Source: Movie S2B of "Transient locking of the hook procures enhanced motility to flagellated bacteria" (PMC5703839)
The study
The authors film fluorescently labelled flagellar filaments of bacteria in confining media (soft agar and a lyotropic liquid crystal) to study how cells change swimming direction. The rotary motor can turn counterclockwise (CCW) or clockwise (CW) and drives the filament through a short joint, the hook. Rotation direction is inferred from filament shape: 'normal' means CCW, 'curly' or 'semi-coiled' means CW.

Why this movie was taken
It belongs to the liquid crystal set, about 12 wt% disodium cromoglycate, a medium that keeps cell and filament along one axis and so simplifies analysis. The bacterium is Salmonella strain EM800, which has a single flagellum. A cysteine in the filament protein FliC is labelled with an Alexa Fluor maleimide dye (488 or 546; which one is not stated for this movie), shown in green; no separate cell-body label is described. Fluorescence microscopy, 100x objective, single panel. The printed clock runs 0.00-9.87 s over 300 frames (about 33 ms each). A circular arrow icon at lower left probably marks rotation direction; its colour code is not explained. Scale not given for this file.

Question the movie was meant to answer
How do the shape, position and motion of the filament change over time, particularly around changes in motor rotation direction?

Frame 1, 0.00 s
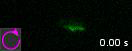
This single Salmonella swims with one flagellum: a rotary motor in the cell envelope, driven by ion flow, turns a flexible hook, which turns a long helical filament of FliC subunits. Only FliC carries the dye, so the signal reports the filament, while the cell body and motor stay essentially unseen. From other work, CCW rotation keeps the filament in its left-handed normal form, which pushes the cell from behind. When phosphorylated CheY binds the motor's switch, rotation turns CW, and the reversed torque can flip the subunit packing into right-handed semi-coiled or curly forms. With only one filament there is no bundle to come apart, so any change in shape or travel should trace back to this motor, hook and filament. The liquid crystal resists reorientation, which holds cell and filament near one axis and asks how a cell changes direction when it cannot freely tumble.

At the start, the filament is a short, uneven streak lying roughly along one axis, with fainter haze along one flank that could be out-of-focus filament or weak signal around the body. Its helical turns are too blurred here to name a form. The solid arrow is drawn clockwise. In companion recordings of this study, the mirrored, dashed arrow goes with long waves on the filament and the solid arrow with short or unresolved ones, so solid probably marks CW and dashed CCW. One frame cannot show swimming direction.

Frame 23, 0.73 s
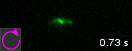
The motor is probably driving one uninterrupted run: the filament travels steadily along its axis by a little over half its visible length in 0.73 s, with no pause or reversal. It also slides sideways about half as far, yet its axis tilts by only a few degrees, so the liquid crystal seems to hold the cell's orientation more firmly than its position. A rotating helix generates thrust along its axis, whereas diffusion would not normally carry it so consistently one way. The haze stays beside the filament and none runs ahead of it, so the body may lie alongside; travel direction alone does not reveal CCW or CW rotation.

Two bends about half a visible length apart recur along the filament. Such short spacing would suit a curly or semi-coiled form and a solid arrow that means CW, but without a scale this is tentative. The signal brightens most at one place in the field as the filament slides through it, so uneven imaging explains the brightening better than a change of form. The unchanged arrow is consistent with one rotation state throughout.

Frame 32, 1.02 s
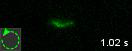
The motor probably reverses near the end of this interval: the icon flips from the solid to the mirrored, dashed arrow between 0.96 and 0.99 s, probably CW to CCW, and the filament changes shape with it. The run has already stalled, with the filament holding nearly the same place from 0.73 s onward, so thrust was lost or balanced before the marked switch. Slowing of the motor, or a filament form that pushes poorly, could explain this.

While stalled, the filament still carries short bends. In the first dashed frames these give way to a single deeper curve, and by 1.02 s a shallow arc spans nearly the whole filament with its ends almost in place. The reversed torque, passing through the hook, has probably begun repacking FliC toward a longer-pitched form such as normal. A rotated view of one unchanged helix would not be expected to double the bend spacing, though two frames are little evidence. Travel has not reversed.

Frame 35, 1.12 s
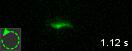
The filament is probably turning about its long axis without moving the cell along. It alternates between two outlines from one frame to the next: a sagging arc with its thin end tipped one way (1.02 and 1.09 s), and a shallow S with that end tipped the other way (1.06 and 1.12 s). A rotating helix seen from the side would do this, roughly half a turn per 33 ms frame, though sampling this coarse cannot fix the speed or direction.

Both outlines belong to one wave about as long as the visible filament, roughly twice the bend spacing of the run. The change of form at the switch has therefore lasted, as expected if FliC has gone from a curly or semi-coiled to the normal form; in E. coli, curly filaments have a pitch near 1.3 µm and normal ones about 2.5-3 µm (PMC7522084).

The filament's ends and axis barely shift, so rotation is not yet producing net travel. One guess is that stretches of opposite handedness coexist and their thrusts partly cancel; drag from the liquid crystal on the unseen body could also delay departure.

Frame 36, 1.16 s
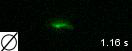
The motor's rotation is no longer assigned a direction: the authors' icon changes from the dashed arrow to a struck-through circle. In a companion recording the same symbol covers a time when the filament is visibly folding, so it more likely means "direction not assignable" than "stopped". The filament keeps its thin end tipped the same way as at 1.12 s, when the earlier alternation would have brought back the sagging arc. This could reflect slowing, a pause, or a small change in rotation speed at this coarse sampling; one repeated outline cannot separate them.

The filament keeps its place, axis and approximate length, so the cell gains no net travel and FliC still shows the long wave rather than a new form. Its thin end is fainter, perhaps because it lies slightly out of focus. If the dashed state was CCW, the motor may be about to switch or already switching, but nothing in this frame shows it.

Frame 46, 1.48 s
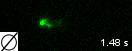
The filament folds over and is carried to the other side of the end that led the earlier run, probably by torque from the motor acting through the hook. Over about 0.3 s it bows into an arch, tightens by 1.39-1.42 s into an open C, and by 1.48 s is gathered into a bright, compact end with a short tail. Its former trailing end is pulled in by most of a filament length while the other end moves out past its old position. This bending builds up over many frames, so simple turning of a fixed helix cannot explain it.

From about 1.42 s a faint haze is left where the filament used to lie. It is probably the cell body, uncovered as the filament leaves it, which would put the motor near the end that led the run. FliC may be repacking toward a more curved semi-coiled form while the filament buckles near its base; tilt through the focal plane could add to the compaction. The displacement comes from folding, not from swimming. The unchanged struck-through icon fits "direction not assignable" while the filament is in this state.

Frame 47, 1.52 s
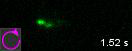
The motor again has a definite direction: the icon returns to the solid arrow, ending the struck-through interval that began near 1.16 s. If solid means CW, the motor has gone from CW to CCW and back, and the filament folded over during the return switch from CCW to CW.

The filament's compact end opens slightly: its bright spot lengthens and moves outward along the original axis, while the fainter tail stays nearly in place beside the haze. The visible filament therefore stretches rather than travelling as a whole, so this is not yet evidence of a new run. Motor torque may be drawing the gathered part into a more elongated helix, perhaps as FliC settles into a new form, or a bent filament may be relaxing elastically. With only about 33 ms between frames, rotation or tilt of a curved filament could give the same result. This quick opening makes the compact shape at 1.48 s look like a step in the fold rather than a settled form.

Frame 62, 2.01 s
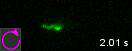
The motor is probably producing net thrust again: once the filament has straightened out, it travels along its own axis as a unit. Between 1.52 and 1.68 s the compact end disperses into an extended wavy form, with little net travel. Both ends then advance together, by about a quarter to a third of the visible length by 2.01 s, opposite to the first run. Steady travel at nearly constant length fits motor-driven rotation better than elastic relaxation, which could still have helped the initial opening.

Shallow undulations about half a visible length apart are now visible and persist as the filament moves. That is the spacing of the first run and about half that of the long wave at 1.02-1.12 s, so FliC has probably returned to a curly or semi-coiled form, as expected if the solid arrow means CW. Faint haze lies beyond the leading end and none behind, so it probably marks the body, with the filament pushing from behind; out-of-focus filament is less likely because the haze was uncovered by the fold. The axis barely turns, consistent with guidance by the liquid crystal.

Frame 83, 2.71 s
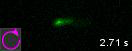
The motor is probably sustaining the run that began before 2.01 s: the filament keeps advancing along its axis in the same direction, its trailing end moving by about half the visible length in 0.7 s without a stall or reversal. Its orientation changes little despite sideways drift, as expected under liquid-crystal guidance. The unchanged arrow agrees with one rotation state.

The undulations blur by about 2.4 s, probably through focus, since travel continues smoothly and no bending or folding accompanies the change. The brightest signal seems to move from the leading to the trailing part, but it stays at the place in the field that also brightened the first run, so the filament is sliding through a brighter patch rather than changing. I cannot follow the short-spaced bends through the blur.

The haze ahead of the filament persists and moves with it, spanning roughly one filament length, so it is probably the cell body. The filament is then pushing from behind. That does not show CCW rotation, because a right-handed curly filament pushes when it turns CW (PMC7522084), which fits the spacing seen at 2.01 s.

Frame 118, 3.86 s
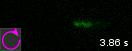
The motor is probably sustaining one long run. The filament advances by roughly its own visible length in 1.15 s, in the same direction as before and at a similar or slightly higher average pace, and I see no stall or reversal. The unchanged arrow agrees, so this rotation state has probably lasted more than 2 s. The axis tips slightly near 3.66 s and is almost level again by 3.86 s, as expected if the liquid crystal resists turning.

Undulations return from about 3.3 s, again about half a visible length apart, without any bending or coiling. This supports the view that FliC kept one short-pitched helix through the blurred stretch, which was probably a change of focus. Although there is no scale, the spacing is about half that of the wave at 1.02-1.12 s, so curly or semi-coiled fits better than normal. The dimmer signal could reflect focus, uneven illumination or dye bleaching.

The haze still leads the filament at a fixed distance, so it is very probably the body, pushed from behind by a filament turning CW.

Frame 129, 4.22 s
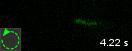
The motor probably reverses from CW to CCW at 4.06 s, when the authors' arrow changes to its dashed mirror image, and the filament answers almost at once. Until 4.03 s it carries short bends. In the first dashed frame it becomes one deep arch, and it then alternates from frame to frame between an arch and a flat or gently sloping outline, so the slope at 4.22 s is one phase of a rotating, longer wave. The new torque, passing through the hook, has probably repacked FliC from a curly or semi-coiled form toward normal. In E. coli, motor switching can convert the filament the other way within 100 ms (PMC7522084), so such speed is plausible. A change of focus would not be expected to double the wave spacing exactly at the switch.

The filament also becomes slightly longer. Its trailing end advances only about a tenth of the visible length from 3.86 s, against roughly a third at the earlier pace, so the run has slowed, apparently beginning just before the icon change. I see no backward run. A left-handed normal helix turning CCW would still push the body, still seen as haze ahead, in the same direction.

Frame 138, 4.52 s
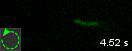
The motor is probably turning the filament nearly in place. The filament keeps switching between an arch (4.26-4.36 and 4.42-4.46 s) and a sagging or sloping outline (4.22, 4.39 and 4.52 s), often within a single 33 ms frame. A rotating helix seen from the side would do this. Because each frame can hold half a turn or so, the sampling does not reveal the true speed or which way the wave runs along the filament; picking every second frame can make one bend appear to drift toward the body, but this is not evidence of a wave that would push the cell backward.

The visible filament carries roughly one long wave, about twice the bend spacing of the run, which fits the normal form under CCW rotation. Both ends creep forward by only about a tenth of the visible length over the whole dashed interval, perhaps a fifth of the run's pace. Thrust is therefore weak but not reversed. A slower motor, an only partly converted filament, or drag on the body could explain this. The arrow is unchanged.

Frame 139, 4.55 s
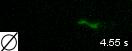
The motor's rotation is probably no longer readable from the filament: the authors' icon changes to the struck-through circle, ending the dashed state that began near 4.06 s. As before, "direction not assignable" seems likelier than "stopped", because the filament is plainly changing. In a single 33 ms step it goes from a shallow outline to a clear S, with a crest, a trough and an upturned end nearest the haze. Its trailing end draws inward a little, while the opposite end barely moves.

Turning of the same helix could account for much of this, since bends almost as deep appeared at 4.06 and 4.29 s. The inward shift of the trailing end and the sharper turn near the haze suggest something more: torque passing through the hook may be starting to bend or repack the filament near its base. In the first struck-through interval, strong bending followed. If the dashed state was CCW, this may be the start of a switch back to CW. One frame cannot establish a new FliC form, and the small shift is not yet a run.

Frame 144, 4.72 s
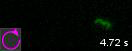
The filament folds over and ends up on the other side of one nearly fixed end, probably its base at the motor. The end nearest the haze bends sharply at 4.59 s and forms a hook. The bend then moves down the filament while the formerly trailing end is pulled forward, giving an open loop by 4.65 s. By 4.72 s a somewhat shorter filament occupies the place where the haze lay, and no haze is left ahead of it. This makes it very likely that the haze marked the body and that the filament now lies along or around it.

A likely mechanism is reversed torque pulling the filament toward the cell, bending the flexible hook and possibly helping FliC repack into a tightly coiled form. The displacement comes from folding, not yet from swimming. The solid arrow returns, so this fold, like the one at 1.2-1.5 s, falls within a switch from the dashed to the solid state, probably CCW to CW. The first fold uncovered the body and this one covers it again, so the same kind of switch can move the filament either way. Tilt through focus could mimic part of the loop.

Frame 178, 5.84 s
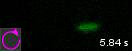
The cell has probably reversed its swimming direction. Between 4.72 and 4.92 s the folded filament straightens and lines up with the liquid crystal's axis with little net travel. It then moves as a unit, opposite to the long run, by more than half its visible length by 5.84 s. Both ends shift together, so this is a real run rather than more folding, and the unchanged arrow fits one rotation state driving it.

The end I took as the base now leads. No distinct haze like that of the long run precedes it, and the signal, finely patchy at 4.92-5.08 s, thickens into a smoother, brighter rod by 5.84 s. A semi-coiled filament wrapped around the body and turning CW would explain this; in other bacteria, wrapped filaments drive backward swimming. In that case the flip reversed the cell by changing where the filament sits, without turning the body. Tilt or defocus could also thicken the signal, and since no coils or body are resolved, wrapping remains an inference.

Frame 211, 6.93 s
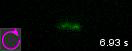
The motor is probably sustaining the reversed run. The filament moves as a unit by a little under its visible length in 1.09 s, opposite to the long run, at a fairly even pace with no stall or folding. That pace is only slightly below the long run's, so the flipped arrangement propels the cell almost as well. The arrow is unchanged, and the axis hardly turns.

The smooth thickening at 5.84 s was probably defocus and is weak evidence for wrapping, because the same filament sharpens into a wavy line by 6.20 s. Two bright bends then lie along one flank, about half a visible length apart. That is half the spacing of the long wave under the dashed arrow at 4.1-4.5 s, and the same as in the earlier solid-arrow runs. FliC has therefore probably returned to a short-pitched curly or semi-coiled form, as expected under CW rotation. Haze along the other flank could be the body or out-of-focus turns around it. No separate haze runs ahead or behind, so filament and body must overlap if the earlier haze was the body, but wrapping in the strict sense remains an inference. The later dimming probably reflects focus or uneven illumination.

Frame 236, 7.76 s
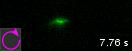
The motor is probably still driving the reversed run. The filament moves as a unit by roughly half its visible length in 0.83 s, somewhat slower on average than before, with no stall or fold. The arrow is unchanged. The filament also drifts sideways, mostly before 7.5 s, yet its axis barely turns, so the liquid crystal still appears to guide its orientation.

At 7.06 and 7.33 s two bright bends reappear about half a visible length apart. Their return supports the short-pitched curly or semi-coiled form, although wrapping around the body stays unproven. The signal then brightens and gathers, first in the leading half and by 7.76 s in the middle. The bright spot stays at the place in the field where both earlier runs also brightened, so the filament is passing through a brighter patch. It is not evidence of overlapping turns or of a new FliC form.

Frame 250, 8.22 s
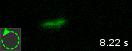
The motor probably switches direction again near the end of this interval. Between 8.18 and 8.22 s the authors' icon changes from the solid arrow to its dashed mirror image, probably CW to CCW.

The reversed run continues until about 8.0 s, then the trailing end stalls while the leading end creeps slightly farther, so net travel falls close to zero. As at the first switch, and less clearly at the one near 4.06 s, thrust fades before the marked reversal. The motor may slow first, or the filament may already be changing before the authors could assign a new direction. The bright patch of 7.76 s spreads into a thicker rod by 7.92 s; brightness depends on where the filament lies in the field, so this says little about its form.

At 8.22 s the filament looks thinner and longer, with its trailing end tipped sideways. Reversed torque could be loosening a short-pitched helix toward the longer normal form, but one dashed frame could also be rotation phase or sharper focus. No unfolding or return run is visible yet.

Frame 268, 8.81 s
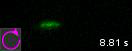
The motor makes a short reversal, then switches back before the cell can change course. The dashed arrow lasts from 8.22 to 8.68 s and the solid arrow returns at 8.71 s, so the excursion, probably CCW, lasts about 0.5 s.

During it the filament shows an arch at 8.32 s and one long wave at 8.42-8.61 s, much as in the earlier dashed interval. It again alternates between outlines from frame to frame, as a rotating helix would. The wave is nearly twice as long as the bends of the solid-arrow run, which supports the normal form under CCW rotation. The cell does not quite stop: both ends creep on in the reversed run's direction by about an eighth of the visible length, at roughly a third of its pace. After the switch back, the trailing end draws inward and the filament becomes a shorter, finely patchy rod, resembling 4.92-5.08 s. FliC is probably repacking into a curly or semi-coiled form, although focus or tilt could shorten it too.

No fold or return run occurs. Unlike the two earlier switches back to the solid arrow, this one leaves the filament on the same side, so the reversal slows the cell without turning it. Travel picks up again after 8.71 s.

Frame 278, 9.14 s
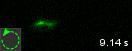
The motor drives the reversed run again briefly, then switches once more. Between 8.81 and 8.98 s the filament shifts by roughly a tenth of its visible length in that run's direction, close to the pace near 7.5 s, as a finely patchy, fairly thick rod. This supports the idea that FliC had returned to a short-pitched form that produces thrust, although its turns remain unresolved.

Between 9.01 and 9.04 s the icon changes to the dashed arrow, so the motor probably goes from CW to CCW after only about 0.3 s. The filament then thins, becomes a longer arch by 9.08 s and, by 9.14 s, a wave whose crest lies nearer the leading end. The same sequence followed the previous dashed switches, so its recurrence favours torque-driven conversion toward the longer-pitched normal form over a chance change of focus. The response appears within about 0.1 s; rotation phase could account for part of it. Unlike the earlier switches to the dashed state, the filament shows no stall here: it keeps moving on in the same direction. No fold or return run follows.

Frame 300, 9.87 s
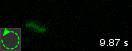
The cell keeps swimming in the reversed run's direction although the arrow stays mirrored and dashed. Both filament ends advance, moving its middle by about two-fifths of its visible length in 0.73 s, close to the pace near 7.5 s. The dashed state can therefore drive steady travel, where the dashed intervals at 4.1-4.5 and 8.2-8.7 s gave only a slow creep; the motor or the conversion of the filament may need time to reach full thrust.

The outline goes from arch to long wave, back to arch, then to a sag and finally a sloping S, as expected for a rotating long-pitched helix. Only one long wave is visible, about twice the bend spacing of the solid-arrow runs, which fits a normal form, though sampling is too coarse to give speed or handedness. If the base still leads, a left-handed normal helix turning CCW and a right-handed curly or semi-coiled one turning CW both push toward the base. Swimming direction then depends on which side of its base the filament lies, set by the earlier fold, rather than on rotation direction alone. No new fold occurs. The final slope is probably a rotation phase, and the dimming may be focus, uneven illumination or bleaching.

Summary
A rotary motor turns one helical FliC filament through a flexible hook, while the liquid crystal holds the cell near one axis. The filament first ran steadily (0-0.73 s) and stalled; at a marked reversal (0.99 s) it took up one long wave. It then folded over the end that had led (1.2-1.48 s), leaving haze, very probably the body, uncovered. It straightened and ran the opposite way (about 1.7-4.0 s) with the body ahead. A second marked reversal at 4.06 s gave the long wave again, with only slow forward creep. At 4.55-4.72 s the filament folded back over its base onto the place of the body. It then ran in the first run's direction until about 8.0 s. Two later marked reversals (8.22 and 9.04 s) brought back the long wave without a fold; the cell crept on during the first and kept swimming the same way through 9.87 s. Motor and true handedness were never resolved.

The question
Largely answered. Travel reversed twice, each time after the filament folded to the other side of its base, while its axis stayed nearly constant. Filament form follows the authors' icons: under the solid arrow, where bends are resolved, they lie about half a visible length apart; under the dashed arrow one wave about twice as long appears within one or two frames and alternates frame to frame as a rotating helix would. A twofold ratio fits curly or semi-coiled against normal (in E. coli about 1.3 against 2.5-3 µm, PMC7522084). With the way the arrows are drawn and companion recordings, solid probably means CW and dashed CCW. The struck-through circle covers the two folds. Curly and semi-coiled cannot be told apart, and wrapping around the body is inferred from their overlap, not seen.

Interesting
First, runs in opposite directions share the solid arrow (0-0.73 and 4.92-8.0 s against 1.7-4.0 s), and the dashed state at 9.04-9.87 s drives the cell the same way as the preceding solid run. If the base is where I place it, every run goes base-first. A normal filament turning CCW and a curly one turning CW both push toward the base, so filament side, not rotation alone, sets course. I am fairly confident of the pattern, less of the cause. Labelling body and filament together, with faster imaging to read handedness, would test it.

Second, both folds fell at a dashed-to-solid switch, probably CCW to CW, and none at the four solid-to-dashed switches. The dashed-to-solid switch near 8.7 s gave no fold, so the switch may permit a flip without ensuring it. One fold took the filament off the body and the other put it back, so its starting side does not decide. Dashed time does not either: about 0.2 and 0.5 s before folds, about 0.5 s before the failure. Hook compliance, or how far the filament had repacked, might. Confidence is low with so few events; altered hooks and many scored switches would test it.

Third, travel clearly stalled before two of the four solid-to-dashed reversals (0.73-0.96 and 8.0-8.2 s), slowed less clearly before 4.06 s, and did not before 9.04 s. The motor may slow before switching, or the annotation may lag. Confidence is low; high-speed filament imaging, compared with bead-based motor recordings under matched load, could separate these.

